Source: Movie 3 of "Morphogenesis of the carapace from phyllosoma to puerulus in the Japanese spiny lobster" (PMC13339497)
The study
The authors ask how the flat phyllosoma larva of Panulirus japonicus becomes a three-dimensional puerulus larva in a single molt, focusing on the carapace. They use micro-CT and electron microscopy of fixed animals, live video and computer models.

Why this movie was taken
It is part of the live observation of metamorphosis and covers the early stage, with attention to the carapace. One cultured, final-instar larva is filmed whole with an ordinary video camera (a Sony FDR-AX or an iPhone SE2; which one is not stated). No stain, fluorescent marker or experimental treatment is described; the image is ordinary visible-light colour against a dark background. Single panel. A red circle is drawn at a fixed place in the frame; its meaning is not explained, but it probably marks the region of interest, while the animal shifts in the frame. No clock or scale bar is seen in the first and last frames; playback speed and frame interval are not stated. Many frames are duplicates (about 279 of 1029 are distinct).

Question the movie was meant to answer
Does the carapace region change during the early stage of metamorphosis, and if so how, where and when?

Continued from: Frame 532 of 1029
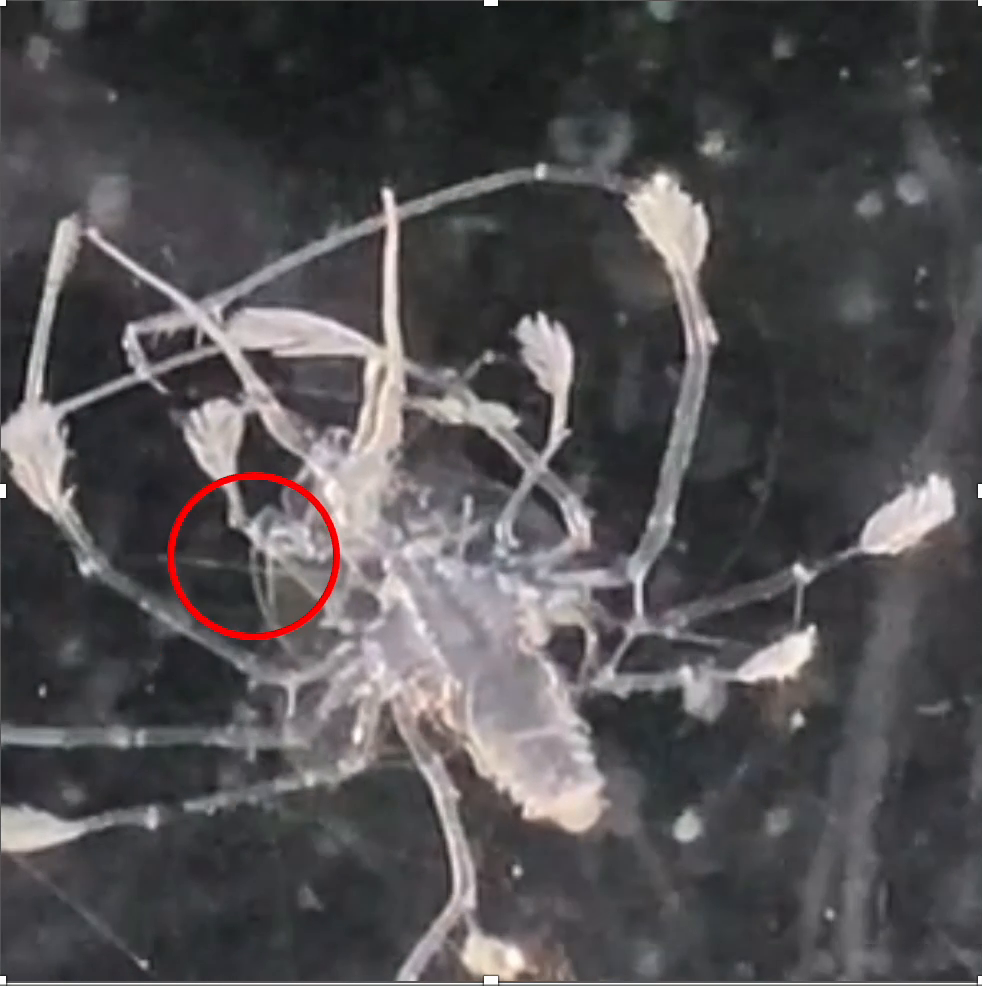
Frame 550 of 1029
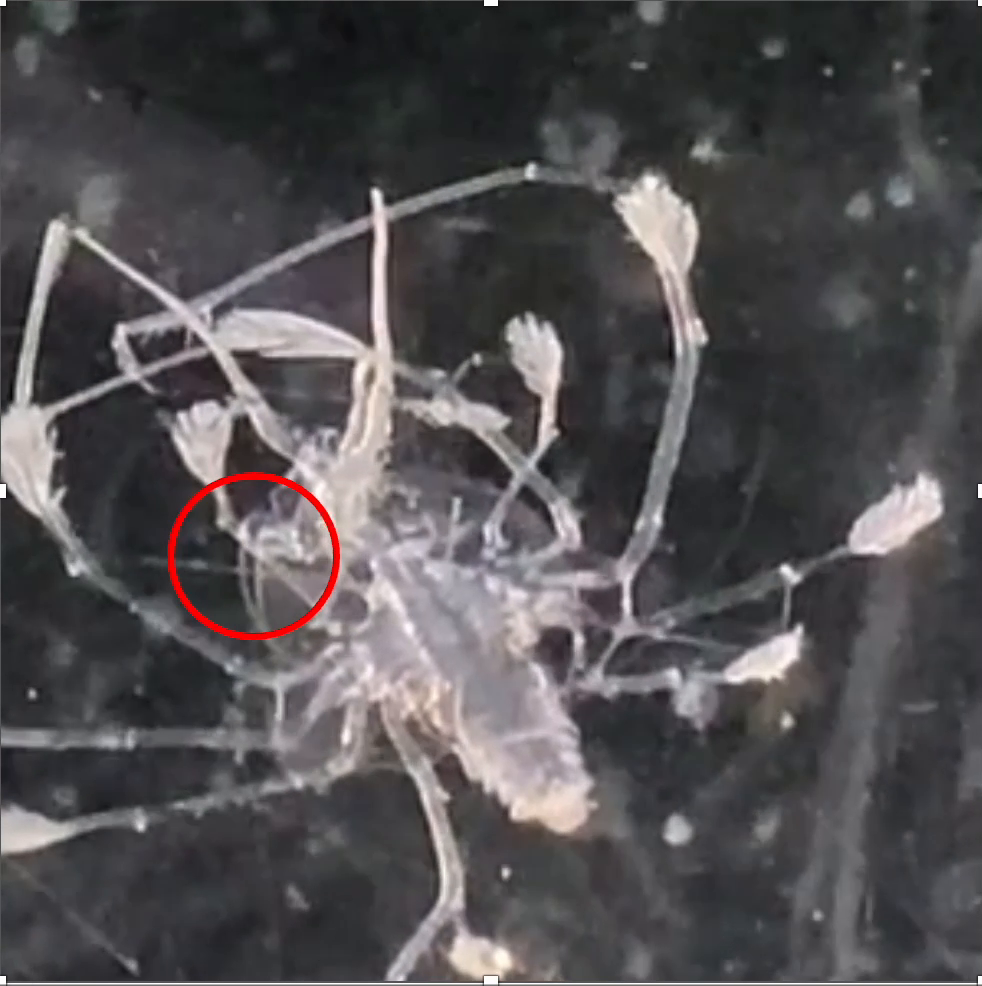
The larva remains quiet, and its shield epidermis makes no clear further withdrawal from the old cuticle. The inner and outer margin lines beside the head shift together with the body, and the small differences in their spacing are no larger than the variation from view to view.

The faint oblique edge crossing the grey sheet persists throughout, running from the side of the head back toward the leg bases, and it looks slightly clearer by the end. A momentary focus effect is therefore less likely. It could be a fold or inner border in loosened tissue, but a fixed ridge or an appendage seen through the transparent shield would also persist. Only movement relative to the outer line would point to retraction.

The antennae, legs and abdomen hold their pose as animal and debris drift together. Neither renewed flexing nor a split in the shell is visible, so any remodeling is probably slow and hidden beneath intact cuticle.

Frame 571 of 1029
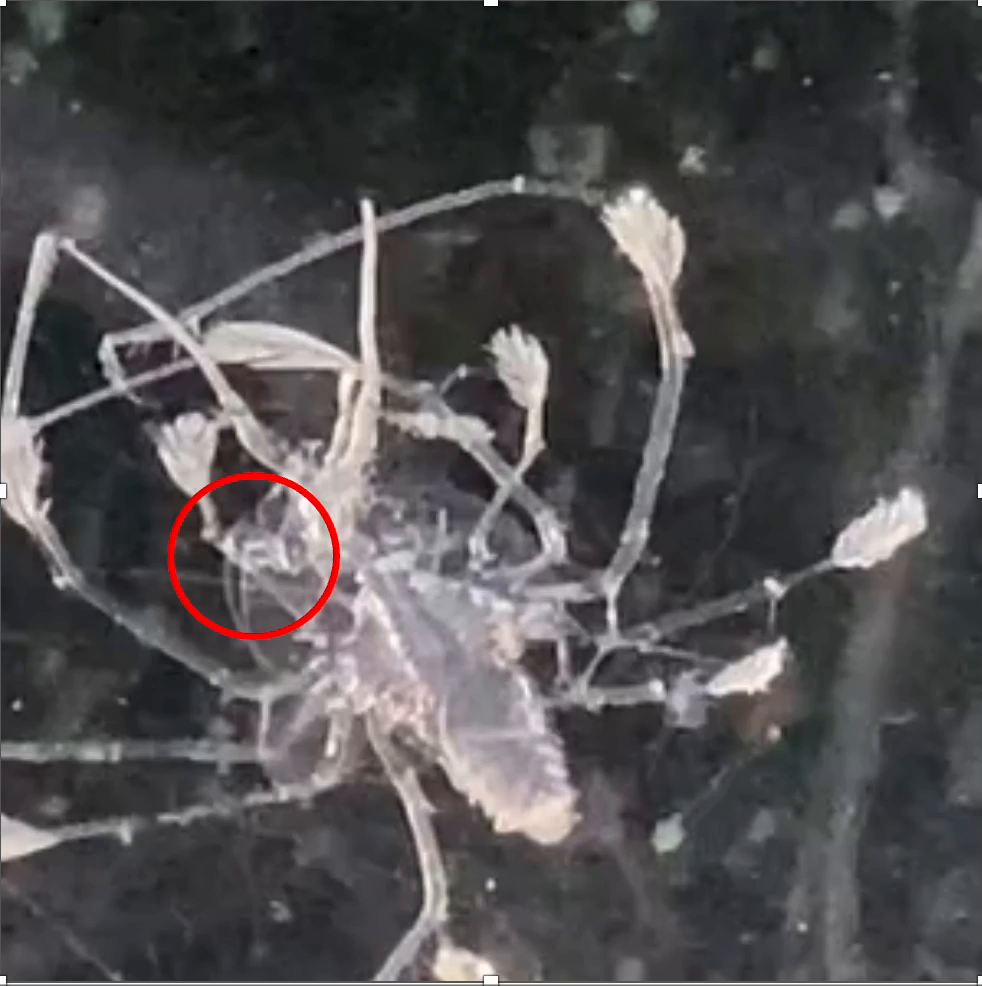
The larva stays quiet, and its shield epidermis makes no measurable further withdrawal from the old cuticle. Beside the head, the inner and outer margin lines shift together with the body, keeping a similar gap, still widest just behind their front end and narrower toward the leg bases.

The oblique edge across the grey sheet travels with them and keeps its position relative to the outer line. That gives no support to its being the moving border of retracting tissue. A fixed ridge, or a limb seen through the transparent shield, fits at least as well, although a stationary fold in already loosened tissue remains possible.

The antennae keep their spread and the abdomen its length, while the legs and exopods hold their pose as animal and debris drift in nearly the same direction. The pause in visible muscular effort therefore continues, with no split in the shell. Any epidermal remodeling now is probably too slow to see at this scale.

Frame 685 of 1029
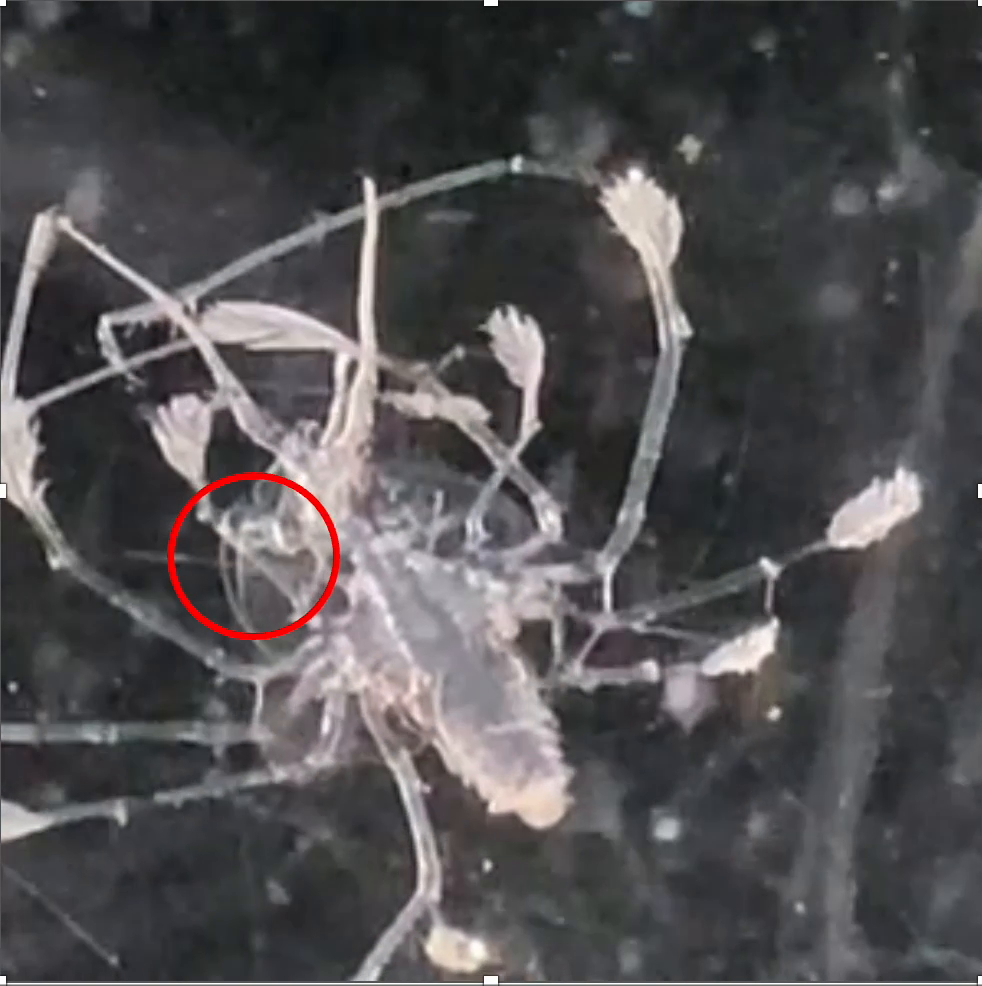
The larva remains mostly quiet, apart from a very slow antennal movement. The more forward-pointing antenna leans slightly outward relative to the neighbouring legs and exopods, creeping across the whole interval, while the opposite tip mostly follows the body. This looks like a minor posture adjustment, still completing the return from the earlier inward swing, rather than renewed effort to loosen the shell.

The shield margin beside the head stays double, and the gap is at most slightly wider. What changes more is the sheet inside it. Its oblique edge sharpens, and by the end a second, curved border faces it on the side toward the thorax, so the sheet now reads as a small triangular flap narrowing to a point at a leg base. This could be loosened tissue gathering beneath the cuticle into a more distinct fold. The viewpoint also changes slightly, since debris shifts by unequal amounts, and part of the outlining could come from that.

The abdomen keeps about the same length, and no split in the shell is visible. Any remodeling is therefore still slow and probably concealed within the old cuticle.

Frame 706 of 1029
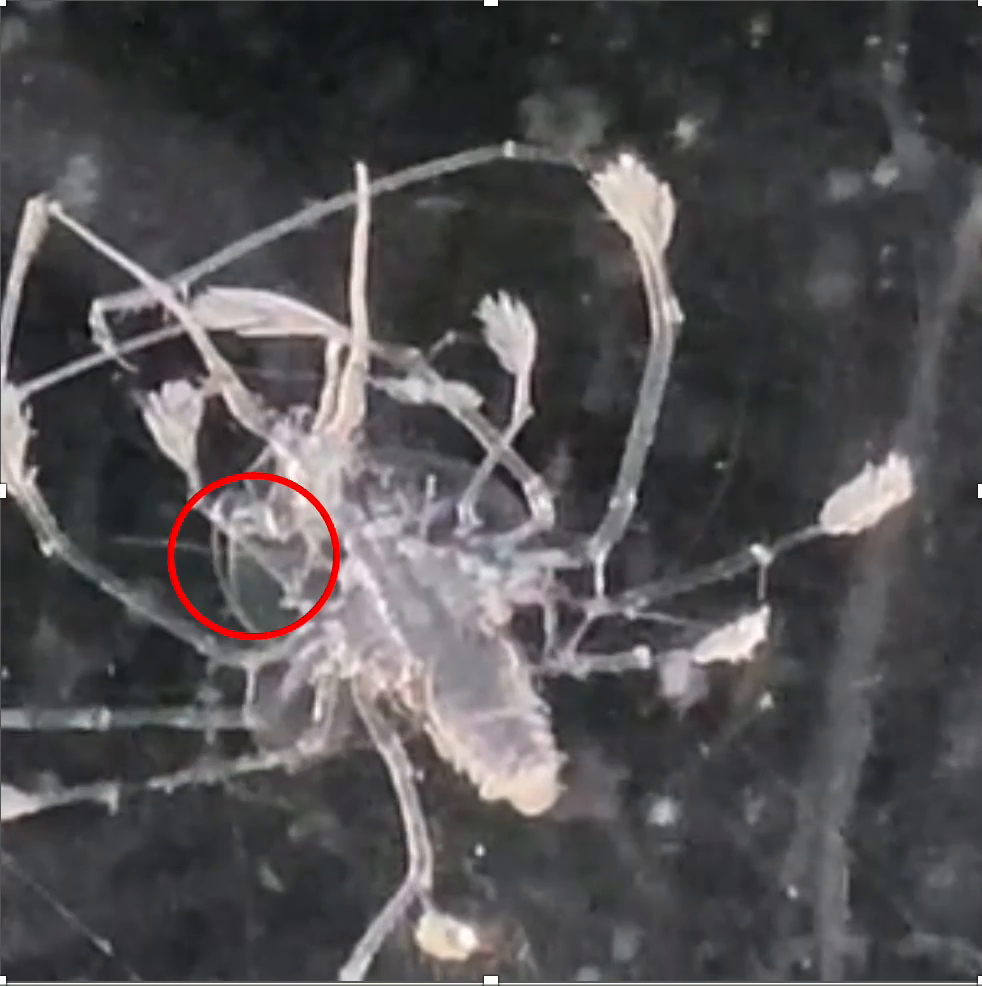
The larva stays quiet, and its shield epidermis makes no measurable further withdrawal from the old cuticle. Beside the head, the outer and inner margin lines travel with the body and keep a similar gap, still converging toward the leg bases. The oblique edge moves with them. The sheet between that edge and the inner line stands out a little more from its surroundings, but without displacement of its borders this fits a small change of focus or lighting as well as tissue gathering or thickening.

The antennae, legs and abdominal tip shift by nearly the same amount, so the outward lean of the forward-pointing antenna is being held and neither the antennae nor the abdomen shows renewed movement. Nothing suggests a fresh pressure or muscle effort against the shell, and no split is visible. If the epidermis has already detached, it is probably in a slow phase, with any cell rearrangement too fine to see through the intact cuticle.

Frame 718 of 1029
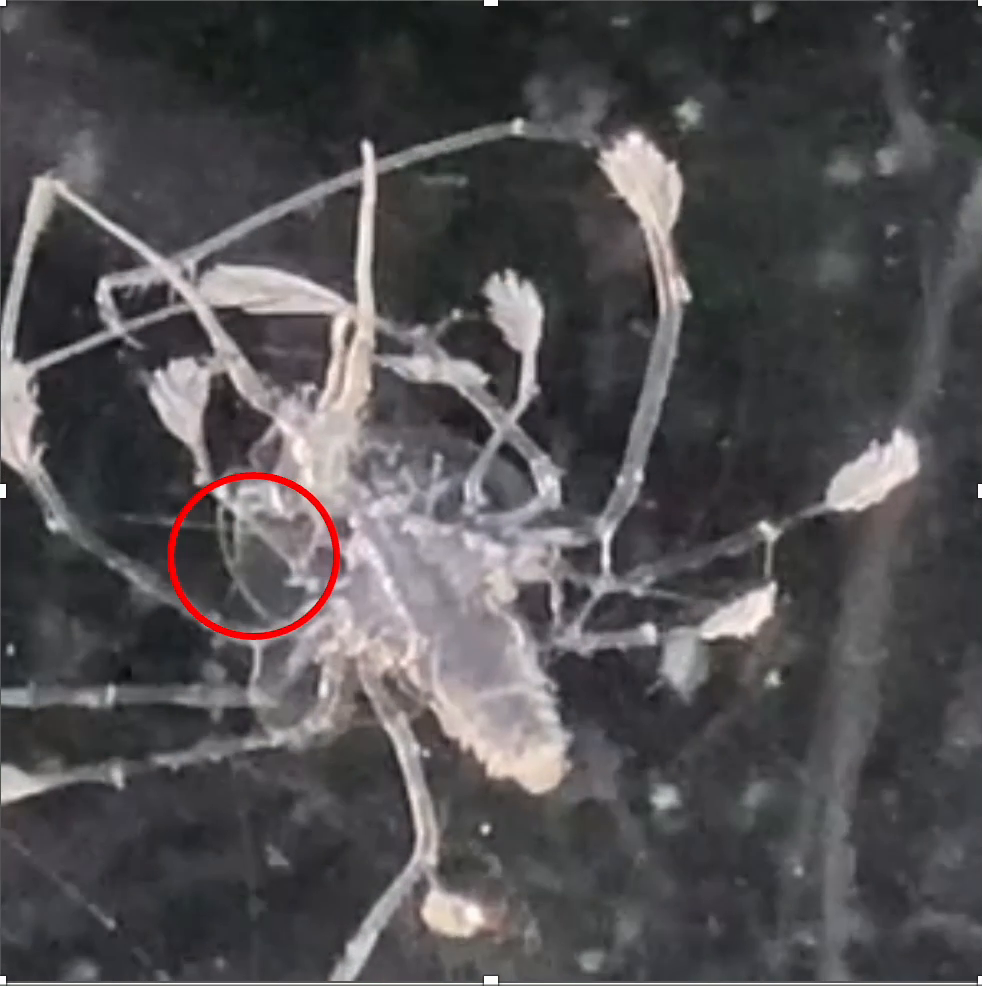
The larva stays still, and its shield epidermis makes no measurable further withdrawal from the old cuticle. Beside the head, the outer and inner margin lines move with the body and keep a similar gap near their front end. Further back, the inner line stops while still clear of the outer one, which continues alone to the leg bases. It therefore no longer looks like a complete second margin, and a slender limb seen through the shield fits it about as well as the edge of withdrawn tissue. The oblique edge also travels with the body, which still allows either a fixed ridge or appendage, or a stationary fold in loosened tissue.

Antennal tips, exopods and abdominal tip shift together by nearly the same amount, and debris drifts the same way though somewhat less. The animal is therefore being carried, or the view is moving, without flexing or antennal effort. The pause in visible muscle activity continues with no split in the shell, so any remodeling is probably slow and hidden beneath the cuticle.

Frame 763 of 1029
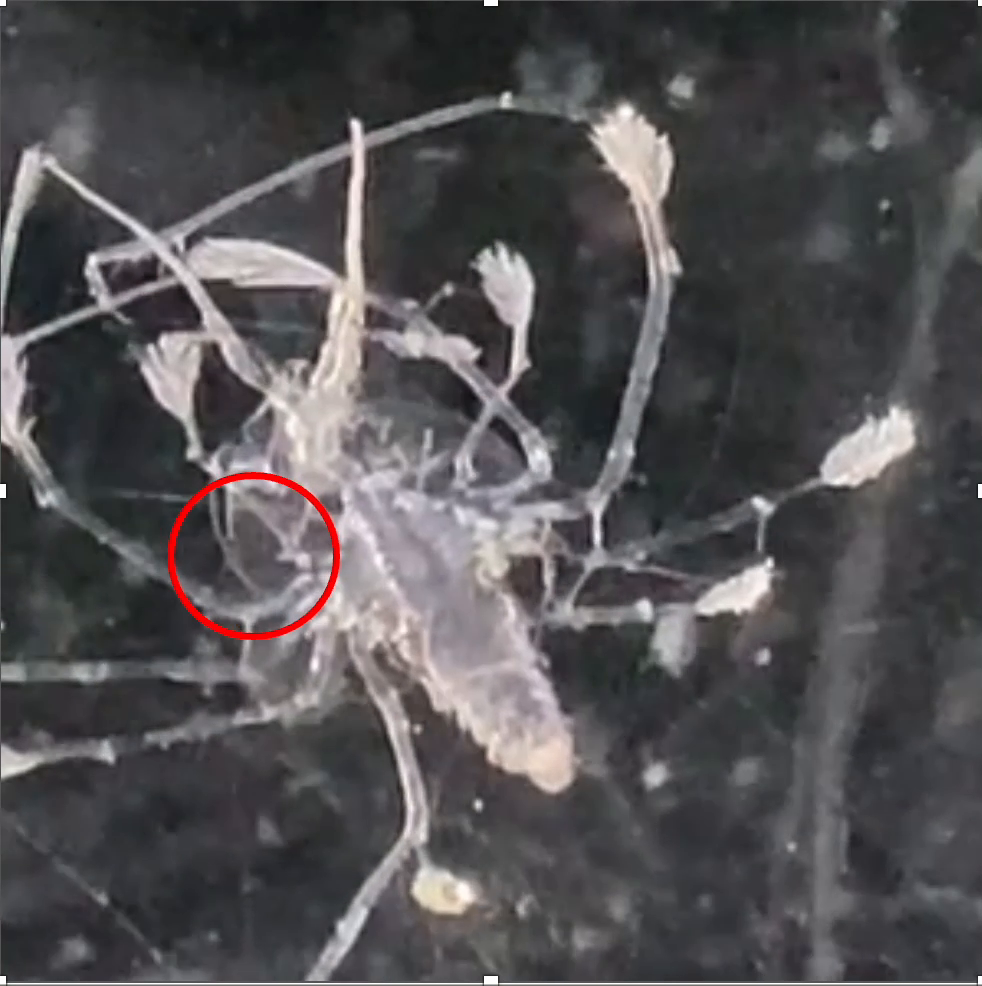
The larva ends its pause by extending its abdomen backward. The extension begins almost at once, reaches most of its extent by the middle of the interval, eases slightly and then resumes toward the end, while legs, exopods, thorax and debris shift forward together. The abdomen therefore ends up longer, with a narrower, more clearly segmented rear. This resembles the earlier extension that later reversed, so it fits another bout of intermittent muscle or hemolymph-driven effort, probably loosening the old shell. Uncurling toward the camera plane could still contribute.

The short paired appendages between the antennae, probably antennules, also close up against the neighbouring antenna late in the interval, as they did during the earlier extension, which favours a repeated movement over a chance tilt. The long antennae barely change their spread.

Beside the head, the shield's outer and inner margin lines and the oblique edge travel with the body at a similar spacing, so renewed abdominal movement is not accompanied by measurable epidermal withdrawal. A leg base behind the sheet looks clearer, which could reflect viewing angle. No split in the shell is visible.

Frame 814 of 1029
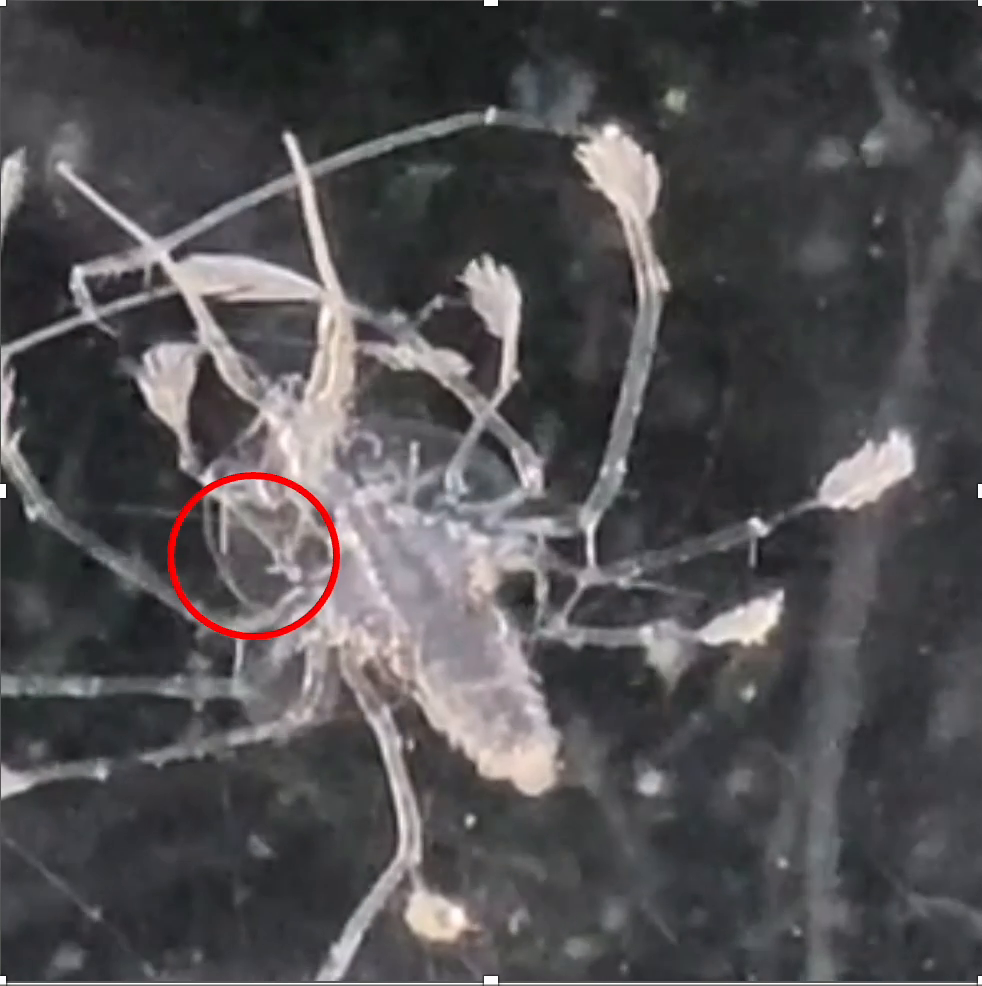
The larva repeats the sequence of its first bout: the abdomen extends, the antennae swing in, and the abdomen then shortens. The abdomen lengthens a little more at the start and holds. From about the middle of the interval the antennae swing toward each other, then the movement slows. The more forward-pointing one moves furthest, bending where its thick base meets the slender outer part, while the base and neighbouring exopods hold their places. A bend at this point suggests movement at a joint, probably by muscle, and not a tilt of the whole larva, though softening or emptying of the sheath could also let it bend.

Late in the interval the abdomen draws forward, its tip failing to follow the backward shift of the legs and exopods. This reverses its last extension, so repeated back-and-forth effort, probably loosening the old shell, fits better than steady elongation. The matching order of the two bouts suggests a coordinated program rather than separate twitches.

Within the shield, the outer line and oblique edge look crisper without clear separation, and the second line is now a short, bright strand with a free end. Further epidermal withdrawal is therefore not shown, nor is a split in the shell.

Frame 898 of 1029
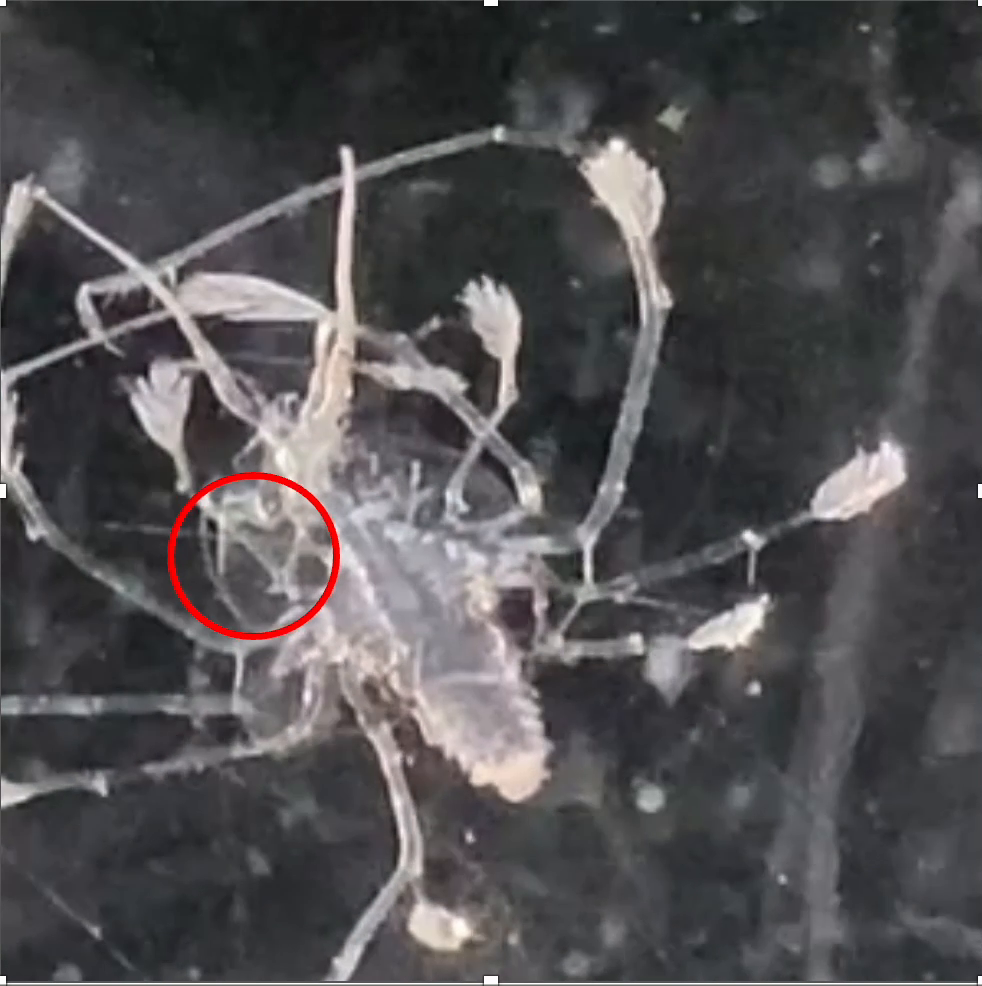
The larva swings its antennae apart again, reversing the convergence of the last interval. Both start back early. The less forward-pointing one makes a small return that is mostly finished by the middle. The more forward-pointing one has further to go, straightening fastest in the first part at the joint between thick base and slender outer part, and then creeping outward until the end. The exopods and legs show no matching spread. A bend that reverses this readily points to muscle working a joint and weakens the idea of a softened or emptied sheath.

The abdomen goes on shortening through about the first half, back to the length it had before this bout, and then holds. Beside the head, a small curled structure loses its loop, perhaps a mouthpart or limb tip uncurling.

In the shield, the outer line keeps its curve and the oblique edge travels with the body. The gap between the outer line and the short inner strand is slightly wider than at any earlier time point, which would fit very slow continued withdrawal, but the step is small enough for tilt to explain. The old cuticle shows no slackening and no split, and live footage ends here, on a held picture.

